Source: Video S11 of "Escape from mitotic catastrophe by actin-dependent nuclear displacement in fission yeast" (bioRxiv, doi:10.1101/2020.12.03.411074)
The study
The authors film living fission yeast (Schizosaccharomyces pombe) mutants that arrest in mitosis and test which parts of the cytoskeleton, if any, affect where the nucleus sits along the cell axis.

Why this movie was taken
It is a drug-treatment movie of the temperature-sensitive double mutant cut7-22 cdc7-24. Cut7 is a Kinesin-5 needed for bipolar spindle assembly; its loss gives monopolar spindles. Cdc7 is a kinase needed for septum formation and for maturation and constriction of the contractile actomyosin ring. Cells were grown at 27°C, shifted to 36°C for 2 h, then given 50 µM Latrunculin A (LatA), which depolymerises F-actin, at time 0. Magenta: mCherry-Atb2 (microtubules) and Cut11-mRFP (nuclear envelope, also spindle pole bodies), both in one colour. Green: LifeAct-GFP (actin). Single panel; the printed clock runs from 0 to 44 min. Frames may be repeated between time-points (unsure). No scale bar is visible in the first and last frames.

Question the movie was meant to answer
In this double mutant treated with LatA, what happens to the position of the nucleus along the cell axis over time?

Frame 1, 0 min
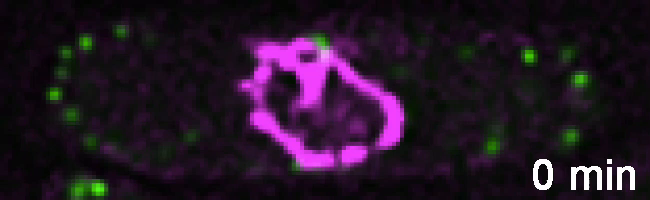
Fission yeast divides with its nuclear envelope intact, so the spindle forms inside the nucleus from spindle pole bodies embedded in that envelope. Normally Cut7 slides antiparallel microtubules to push the two poles apart, while an actomyosin ring assembles around the cell middle and later constricts with the septum under Cdc7-dependent signalling. This double mutant should stall with an unsplit spindle and a ring that cannot mature or constrict. LatA will then test whether F-actin affects where the mitotic nucleus sits along the cell axis.

At this moment the nucleus is still close to mid-cell, with similar lengths of cytoplasm on either side. Cut11 outlines a large, somewhat angular envelope, and a short wedge of Atb2-labelled microtubules projects into the nucleoplasm from one side, as expected of a monopolar spindle; the shared label prevents a clean separation of pole bodies from microtubules. Small projections outside the envelope may be cytoplasmic microtubules. LifeAct still marks actin patches, probably endocytic, around both cell ends, so the drug has not yet cleared F-actin. A stronger spot beside the nucleus at one flank, with a faint one opposite, could be the ring cut in cross-section, though patches would look similar.

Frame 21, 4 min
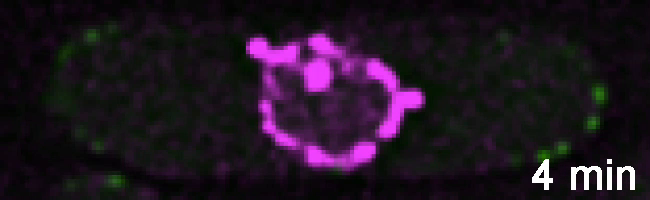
LatA is now stripping the cell of F-actin. It sequesters actin monomers, so short-lived structures such as endocytic patches cannot be rebuilt as they turn over. The stronger LifeAct spot beside the nucleus is gone by 1 min, when three brief spots, probably patches, appear nearer one end and vanish within a minute. The tip patches fade into fewer, dimmer spots and short arcs, with about a third of their signal left at 4 min, while the cytoplasmic haze brightens, as expected if LifeAct is released from filaments. The mid-cell spot's fast loss does not settle whether it was ring or patch.

The nucleus stays near mid-cell with no clear net shift, so this partial actin loss has not displaced it. Its envelope does reshape, and at both ends: by 2 min a narrow knob projects toward one cell end, and the opposite corner, beside the spindle, is drawn into a blunt arm. At 2 min a thick band joins the spindle focus to that arm, so monopolar microtubules may be pushing the membrane out there, although envelope in the shared label could look the same; no bundle is seen reaching the knob. The spindle alternates between wedge and compact spot, probably from tilting or dynamics, and remains monopolar.

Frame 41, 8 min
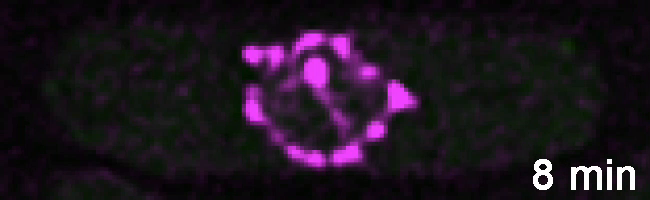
LatA has now removed nearly all the F-actin that LifeAct can report. The remaining patches at both tips give way to faint cortical arcs by 5 min, with about a tenth of the starting patch signal, and only about a hundredth is left by 6 min. The diffuse cytoplasmic LifeAct does not dim over the same minutes but rises slightly, so the patches are being dismantled and their probe released rather than simply bleached. A patch in the neighbouring cell disappears too, which fits a drug effect.

The nucleus nevertheless stays near mid-cell, with no shift beyond frame-to-frame jitter. So far, then, losing these actin structures has not displaced it.

Inside the nucleus, the spindle remains monopolar and dynamic. Thin microtubules fan out from the bright focus, faintly at first, and by 8 min one clear bundle crosses most of the nucleoplasm. Without Cut7 there is probably little antiparallel sliding to split the poles. The envelope knob broadens, retracts by 7 min and partly re-extends, so it is a changing deformation. The clear bundle is aimed well to one side of it, so microtubule pushing there remains unproven.

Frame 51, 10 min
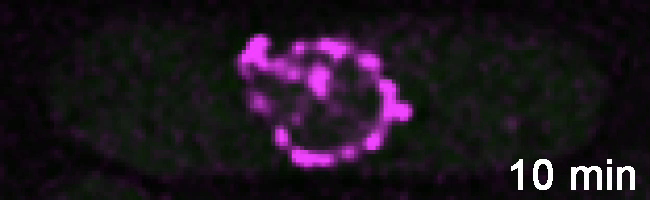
The monopolar spindle keeps re-aiming its microtubules while the nucleus stays put. The bundle that crossed the nucleoplasm at 8 min is gone by 9 min, replaced by one from the same bright focus toward the opposite side of the nucleus, and by 10 min that too has faded. Regrowth of new microtubules or pivoting about the focus would both fit at one-minute sampling. The pole remains single, as expected without Cut7.

At 10 min a bright band links the focus region to an enlarged protrusion at the envelope corner away from the persistent knob. This could be a microtubule bundle pressing on the membrane, or folded envelope; the shared label cannot separate them. The adjoining envelope flank looks weaker and indented, perhaps because it has tilted out of focus.

LifeAct is now only diffuse, with no clear patches left, yet the nucleus remains near mid-cell. These local deformations have not become a net displacement.

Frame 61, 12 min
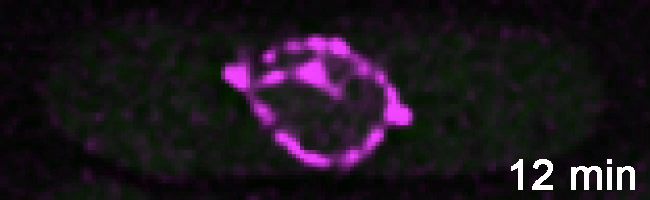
The monopolar spindle keeps working against the nuclear envelope without moving the nucleus off mid-cell. At 11 min the corner protrusion appears as two prongs, with a faint band running back toward the spindle focus; by 12 min a single compact tip remains, a little farther toward that cell end. A short, brighter segment now lies between tip and focus, and another short bundle leaves the focus in roughly the opposite direction. This alignment strengthens the idea that microtubules push out the membrane there, though the shared label still allows folded envelope. The prongs may be the two walls of one protrusion in optical section.

The weak flank regains a continuous outline, so its earlier gap was probably focus or a transient fold rather than lasting rupture. The opposite knob narrows, then shortens again. With LifeAct still diffuse, these deformations persist without visible F-actin, and the protrusion's small advance has not become net nuclear displacement.

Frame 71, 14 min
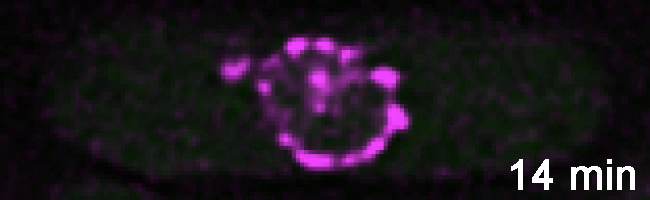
The nucleus rounds up on the side where it had been drawn into a corner, just as the spindle stops supporting that corner. By 13 min the short microtubule segment between focus and tip is gone. The main Cut11 outline has pulled back, leaving the tip as a separate short rod that is dimmer by 14 min. Loss of a pushing bundle would let membrane tension restore a rounder shape, which fits the earlier pushing idea without proving it. The stranded rod could be the end of a thin tether whose neck is too faint or out of focus, a pinched-off membrane piece, or a cytoplasmic microtubule.

The monopolar spindle meanwhile re-aims: a thin bundle reaches the opposite shoulder of the envelope at 13 min, and by 14 min fainter bundles diverge from the focus. The envelope there looks thickened, then interrupted, perhaps a new deformation or a focus change. The persistent knob sharpens, then shortens. The nucleus remains near mid-cell; the receding corner reflects rounding, not displacement.

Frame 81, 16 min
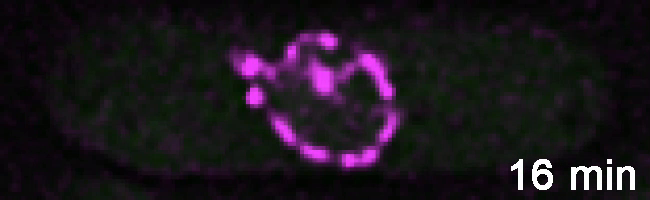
The nucleus is drawn back out into the corner it had just rounded away from, showing that its envelope is reshaped reversibly within about a minute. At 15 min the stranded rod is again continuous with the Cut11 outline, which tapers into it from both sides. The rod was therefore more likely the end of a protrusion whose neck was too faint or out of focus than a pinched-off fragment. By 16 min that corner again looks broken into separate spots.

The monopolar spindle condenses to a compact focus at 15 min, then elongates, with a thin band running to the opposite shoulder. That shoulder is thick and blunt at 15 min but smoothly curved at 16 min, while the formerly persistent knob nearly flattens. Microtubule pushing could drive the shoulder's changes, but no clear bundle reaches the re-formed corner, so membrane tension or nuclear rotation could also contribute.

LifeAct remains diffuse, and the nucleus stays near mid-cell: envelope remodelling continues without visible F-actin or net displacement.

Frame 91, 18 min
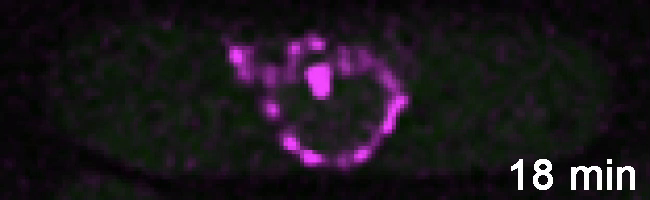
The monopolar spindle now seems to stretch the nucleus from within, then lets part of it relax. At 17 min, bands run from the bright focus in nearly opposite directions, one to the protruding corner and one to the opposite shoulder. Both sites are drawn out, and the nucleus becomes almost triangular. This is the clearest match yet between microtubule direction and envelope shape, and it supplies the link to the corner that was missing at 16 min. An inward-folded envelope along that flattened side could look similar in the shared label.

By 18 min the bands have faded, leaving a compact focus, probably because the microtubules shortened or left the focal plane. The shoulder rounds again, but the corner protrusion persists, so it may not need a continuous visible bundle.

Microtubules pushing inside a closed envelope exert forces within the nucleus itself, so they can reshape it without carrying it along the cell unless it braces against something outside. Both drawn-out sites stop far short of the cell ends, so the nucleus can remain near mid-cell while it is stretched, still with only diffuse LifeAct.

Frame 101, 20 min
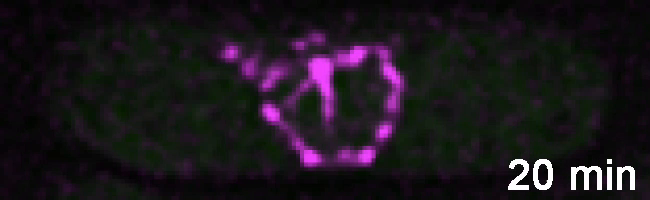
The monopolar spindle extends again after its compact phase at 18 min, sending microtubules across the nucleus as well as along the cell axis. By 19 min the focus is a wedge, with one arm toward the protruding corner and a spike into the nucleoplasm. By 20 min the spike is a long, thin bundle, and a fainter second bundle slants toward the near envelope flank. Both diverge from one focus, so the pole remains unsplit. Growth or tilting into the focal plane could explain the lengthening.

The envelope turns from rounded to polygonal, with a flattened far side. The slanting bundle ends close to one corner, but the long bundle stops short of the far side, so direct pushing cannot be shown to make all the angles; membrane tension or contact with the nearby cell side may contribute. The protrusion breaks into a beaded line, perhaps a thin tether.

LifeAct stays diffuse and the nucleus remains near mid-cell.

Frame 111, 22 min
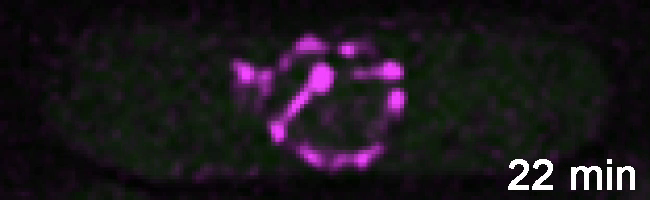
The monopolar spindle swings its main microtubule bundle from across the nucleus to the near flank, and this time the bundle reaches the envelope. At 21 min the focus has a short tail in that direction, and by 22 min a straight bundle joins it to a bright spot in line with the Cut11 outline. The flank shows no clear outward bulge there, so contact alone need not deform it; the microtubules may be growing along or just touching the membrane. Bright spots at both ends could also suggest a short bipolar spindle, but one faint-to-strong rod over a minute is weak evidence for pole separation.

As the transverse bundle disappears, the flattened far side becomes rounder, consistent with membrane tension restoring curvature. The beaded protrusion shortens into a compact stub. The envelope looks fragmented and separate from the focus by 22 min, probably from folding or tilt out of the focal plane.

LifeAct remains diffuse, and the nucleus stays near mid-cell.

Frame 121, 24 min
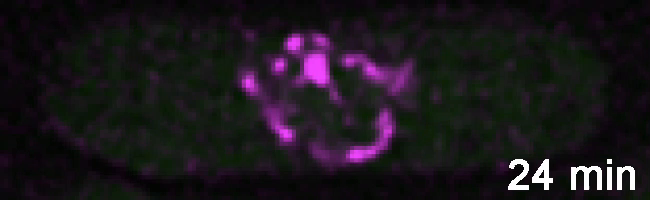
The monopolar spindle loses its long bundle within a minute, which weakens the idea that it had become a short bipolar spindle. By 23 min both the rod and its far bright spot are gone, leaving a single compact focus. A separated pole should usually persist, though it could have tilted out of focus; the far spot was more likely where microtubules met the envelope. A faint tail then points into the nucleoplasm and lengthens by 24 min, probably new growth or a pivoting bundle.

The envelope swaps the end at which it is drawn out. The compact stub fades at 23 min and is nearly gone at 24 min, when the flank below it straightens. Meanwhile the opposite shoulder flares into a forked tip. The visible tail does not aim at that tip, so pushing by unseen microtubules, membrane folding or nuclear rotation all remain possible.

With LifeAct diffuse, the nucleus stays near mid-cell: its outline changes far more than its position.

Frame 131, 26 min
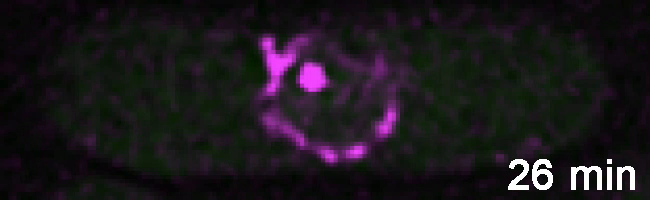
The nucleus again switches the end at which it is drawn out, reversing the swap seen by 24 min. By 25 min the forked shoulder has collapsed into a smooth curve, as membrane tension would produce once a push ends. At the opposite corner, a bright rod now extends from the Cut11 outline. By 26 min this rod is Y-shaped, with two arms running into the envelope, which fits two membrane walls meeting at the neck of a protrusion. A cytoplasmic microtubule beside the envelope could still contribute to the shared label.

The monopolar spindle loses its tail. Only faint strands cross the nucleoplasm at 25 min, and by 26 min the focus is a round spot. On the side away from the Y, the curved shoulder has by then broken up into several faint streaks: either envelope seen obliquely as the nucleus tilts, or thin microtubules fanning out, so the spindle has not certainly shortened. No bundle visibly links the focus to the new protrusion, so microtubule pushing is unproven there. The gap between focus and envelope probably reflects tilt too, since pole bodies normally sit in the membrane.

LifeAct stays diffuse and the nucleus remains near mid-cell.

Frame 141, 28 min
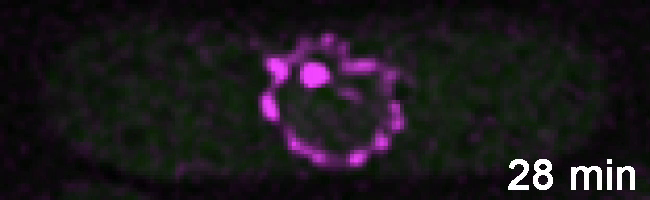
The nucleus rounds up while its monopolar spindle stays compact. The focus remains a single round body throughout, and only a short, faint strand lies in the nucleoplasm by 28 min. With little long microtubule growth visible, membrane tension probably dominates, which indirectly supports the idea that pushing bundles make the larger deformations.

The rounding is not direct. At 27 min the Y-shaped protrusion becomes a short, thick rod apparently detached outside the envelope, and the Cut11 outline dips to meet the focus. By 28 min the rod is reduced to a bright spot within a nearly complete, rounder outline, as if the protrusion had been drawn back in; a folded neck or tilt could explain the brief separation. The focus meeting the outline at 27 min supports the earlier view that its gap from the envelope reflects tilt. The beaded outline may show uneven clustering of Cut11, a nuclear pore component.

LifeAct remains diffuse, and the nucleus keeps its position near mid-cell.

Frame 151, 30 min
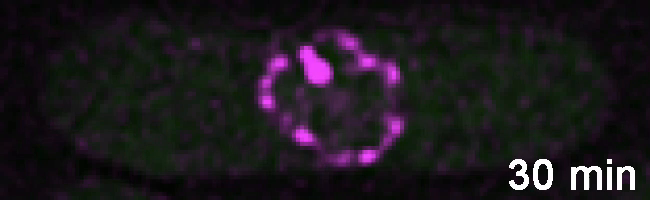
The nucleus finishes absorbing its corner protrusion and rounds up while the monopolar spindle stays short, again as expected if membrane tension dominates when few long microtubules push. This takes an extra step: at 29 min the Cut11 outline is pinched beside the focus, with a small hook outside the notch and faint specks beyond it toward the cell end, perhaps remnants of a thin tether or a cytoplasmic microtubule. The protrusion was therefore not fully drawn in at 28 min, as I had suggested. By 30 min hook and specks are gone and the outline is smoother, though beaded and interrupted.

The focus changes from round to wedge-shaped, then to a short rod whose narrow end reaches the envelope line at a gap in Cut11. That fits a pole body anchored in the membrane with a stubby microtubule bundle pointing inward, seen more side-on; slight pole separation is possible but unproven.

LifeAct remains diffuse, and the nucleus stays near mid-cell.

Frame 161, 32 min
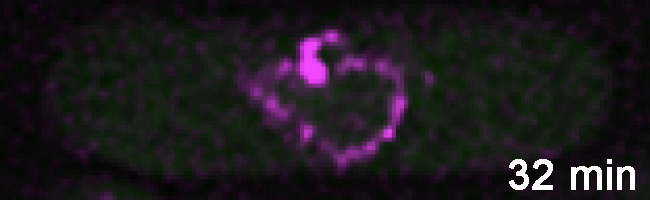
The monopolar spindle grows microtubules back into the nucleus, and the rounding at 30 min proves brief. By 31 min the focus is a longer wedge with a thin strand crossing the nucleoplasm, aimed roughly at an envelope corner that has sharpened on the far side. This fits pushing, but by 32 min the strand is gone or out of focus while the corner remains, so a continuous visible bundle is not needed to hold it.

At 32 min the Cut11 outline beside the focus has moved inward, while the focus itself has hardly moved. It now projects beyond the main outline and curves into a small hook. The pole probably sits in an envelope pouch, with the hook as its wall, although a cytoplasmic microtubule from the pole or a tilted nucleus could look similar. The pole remains unsplit.

The corner toward one cell end also sharpens, but with LifeAct still diffuse, the nucleus stays near mid-cell.

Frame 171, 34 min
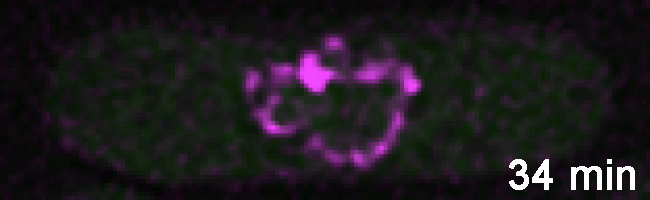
The monopolar spindle appears to push the nucleus out at the shoulder facing one cell end. By 33 min a straight band joins the bright focus to a strong spot at that shoulder, which has changed from a curve to a sharp corner. By 34 min the corner lies farther out, while the band is patchier and no longer clearly continuous with the focus. A microtubule bundle growing along the flank and pressing on the membrane would fit, but the band coincides with the Cut11 outline, so a flank pulled taut could look the same. The spot could be a bundle's end or clustered Cut11, and need not be a second pole.

The hook outside the envelope shrinks to an isolated spot by 34 min as the focus compacts, consistent with a pouch flattening or a cytoplasmic microtubule shortening. At the other end, the pointed envelope blunts, then curls into a broken lobe, suggesting slack, folded membrane.

LifeAct remains diffuse. The nucleus lengthens slightly along the cell axis, but its centre stays near mid-cell.

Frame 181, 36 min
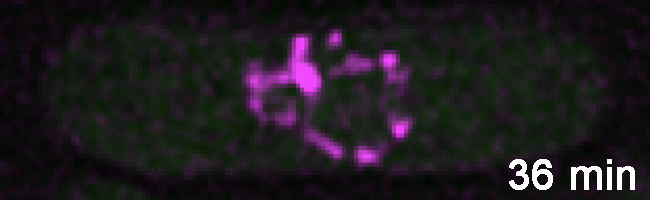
The monopolar spindle sends out arms in several directions again while the nucleus stays put. By 35 min the compact focus is a long rod with a hook beyond the envelope, a short arm toward the lobed end and a thin band reaching the far side. That band could be a microtubule bundle spanning the nucleus, but it also completes a rounded Cut11 outline, so it may be infolded envelope. By 36 min most of it has faded, and the pole is still unsplit.

The lobe nearly vanishes at 35 min except for one bright spot, then returns as a small loop joined to the focus by the arm. It was probably tilted out of focus rather than severed. The hook's return toward the site of the earlier isolated spot suggests that spot was its far end, so the pouch or cytoplasmic microtubule may not have been lost at 34 min.

The opposite shoulder draws back slightly, consistent with relaxation after pushing. LifeAct remains diffuse, and the nucleus is still near mid-cell.

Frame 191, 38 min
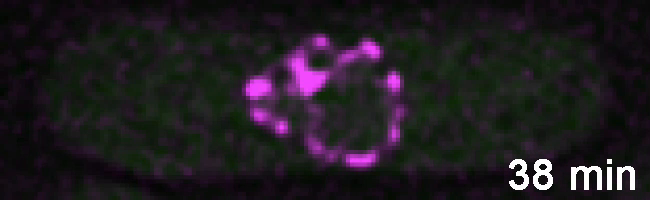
The monopolar spindle briefly splays several microtubule arms from its single focus, then condenses again, while the envelope beside it proves to be more continuous than it looked. At 37 min the focus is star-shaped, with the hook, an arm toward the lobe and a new short spike into the nucleoplasm. By 38 min the spike is gone and the focus is a wedge, with a thin band running to a bright spot at the opposite shoulder. That could be a bundle touching the envelope, but it could also be envelope, since it closes the rounded Cut11 outline.

At 37 min the hook joins a beaded line reaching that shoulder, and by 38 min signal encloses a small dark gap beside the focus. This favours an envelope pouch around the pole over a cytoplasmic microtubule. The lobe opens from a loop into a tapered protrusion with a bright tip, perhaps gathered Cut11 or a bundle end.

With LifeAct still diffuse, the nucleus remains near mid-cell.

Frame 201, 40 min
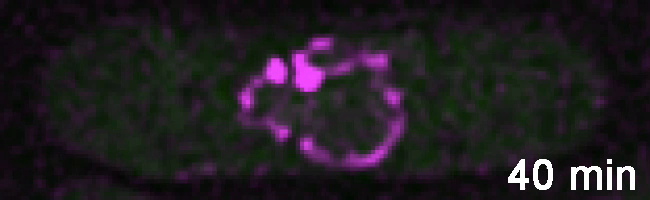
The nuclear lobe keeps its shape after the bright body at its tip leaves, so a bundle end pushing there is probably not what holds it out. At 39 min that body is compact and round at the lobe's end, with the adjoining Cut11 outline faint. By 40 min the lobe is a rounder, more continuous curve that opens into the main nucleus, and a similar body lies on its flank, close to the spindle focus. If it is the same body, it may be clustered Cut11 sliding in the membrane or a shortening microtubule bundle; a displaced second pole body is also possible, but the shared label cannot tell.

The spindle focus lengthens slightly into the nucleus at 39 min, then becomes compact. The pouch beside it looks like a closed loop before opening back into a hook, probably through tilt, while the opposite shoulder smooths, then sharpens as the band from the focus reaches it again.

LifeAct remains diffuse, and the nucleus stays near mid-cell.

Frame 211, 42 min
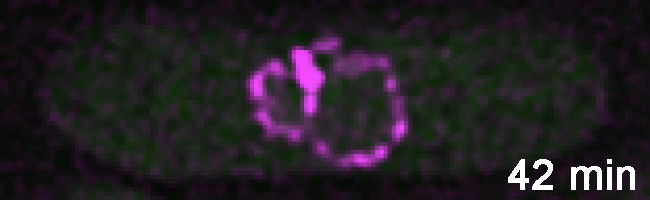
The monopolar spindle condenses and then sends a bundle across the nucleus, in line with the waist between the lobe and the main nuclear body. At 41 min the focus is compact and its band to the opposite shoulder is gone. By 42 min the focus is a rod with a thinner spike aimed at the notch in the opposite flank. Microtubules pushing there should bulge the membrane rather than indent it, so the spike probably does not make the waist; it could also be infolded envelope partly separating the two compartments.

The compact body on the lobe's flank is gone at 41 min, while signal thickens at the lobe's end, then spreads into a thinner, rounder outline by 42 min. This favours mobile Cut11 clusters or folded membrane over a displaced second pole body, though focus changes could contribute.

The far side goes from angular to smooth, as tension would produce. LifeAct stays diffuse and the nucleus remains near mid-cell.

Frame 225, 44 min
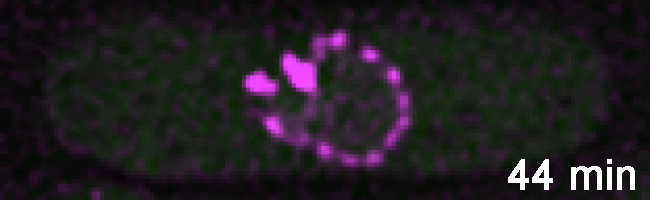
The nucleus loses its waist and becomes one compartment again as the monopolar spindle retracts its spike. By 43 min both notch and spike are gone, and the Cut11 outline runs straight from the main body into a tapered corner. Their joint loss fits the spike having been partly infolded envelope, although microtubule shortening alongside membrane relaxation would look the same. By 44 min the far side is rounder and beaded, and faint strands leave the compact focus into the nucleoplasm.

At the tapered corner, a spot at 43 min becomes a compact body nearly as bright as the focus, much like the one at 39 min. Its return keeps a displaced second pole body possible, alongside clustered Cut11 or a microtubule bundle.

LifeAct stays diffuse and the nucleus ends near mid-cell, its centre within about 2% of cell length of the middle despite constant reshaping. In the companion movie without LatA, a nucleus of the same mutant has by this time moved off centre toward one end, beside a persistent mid-cell actin ring. F-actin is therefore probably what displaces the mitotic nucleus, and removing it leaves the nucleus where it was. This cell cannot show whether microtubules also help to keep it there.

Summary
Fission yeast keeps its nuclear envelope in mitosis, so spindle microtubules grow inside a closed nucleus. Without working Cut7, poles are expected to stay unsplit; Cdc7 loss should prevent ring maturation and constriction. At 0 min this cell has LifeAct-marked actin patches at both ends, a Cut11 outline near mid-cell and a monopolar-looking wedge. LatA removes the spot beside the nucleus by 1 min. About a third of the tip-patch signal is left at 4 min, a tenth at 5 min and a hundredth at 6 min, leaving diffuse LifeAct; no actin ring is seen afterwards.

The spindle then repeatedly condenses and extends bundles (across the nucleus at 8 and 20 min, toward opposite corners at 17 min). The envelope forms and loses corners and protrusions, from 2 min onward and notably at 11–18, 24–29 and 33–44 min, and rounds at about 30 min while the spindle is short. Pushing microtubules opposed by membrane tension probably explain much of this, but Atb2 and Cut11 share a colour. Through all of it the nucleus remains near mid-cell.

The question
The nucleus stays near mid-cell for the full 44 min of LatA treatment: its centre keeps within about 2% of cell length of the middle, no more than reshaping would cause. Loss of actin patches by 6–7 min shows that the drug acted, and bleaching does not explain it, because diffuse cytoplasmic LifeAct rises meanwhile. The companion movie of the same mutant without LatA (Video S10) supplies the comparison. There LifeAct spots persist at both flanks of mid-cell, joined at times by a band across the cell, as expected of a ring that does not constrict, and the nucleus shifts to one side of it by at least 6% of cell length. LatA therefore appears to suppress nuclear displacement, which points to F-actin as the source of the displacing force; since the untreated nucleus moves without visible ring constriction, constriction is not strictly needed. This compares one cell with one cell. It does not separate cables from ring, since LatA removes both. Microtubules remain here and keep deforming the nucleus, so spindle activity alone does not displace it, but whether microtubules help centre it is untested. In interphase fission yeast, actin cables are needed for a microtubule-independent nuclear movement [PMC8015250], so actin-based forces on the nucleus are plausible. Faint filaments below detection are possible.

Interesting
1. The nuclear envelope deforms reversibly within a minute or so without visible F-actin, sometimes in line with bundles (17 min) and sometimes not. Intranuclear microtubules may push a slack envelope; elsewhere, microtubule ends lacking a pole body draw out thin membrane tethers from fission yeast nuclei [PMC1993828]. I am moderately confident; separate microtubule and envelope colours, or adding a microtubule drug to LatA, would test it.

2. A compact bright body appears at the nuclear corner near the spindle focus at 39 and 44 min. It could be a displaced second pole body, clustered Cut11 or a microtubule bundle. Confidence in any one is low; a pole-body marker such as Sid4 in a third colour, with z-stacks, would decide.

3. The Cut11 outline goes from thick and nearly continuous at 0 min to beaded by 44 min. The untreated cell's outline also thins and becomes beaded, so LatA is not needed for it. Nuclear pores may cluster during prolonged arrest, but the bright signal shrinks steadily in both, so bleaching could produce the same look and confidence is low. Imaging a second pore protein and a general membrane marker, with sparse sampling, would separate these.

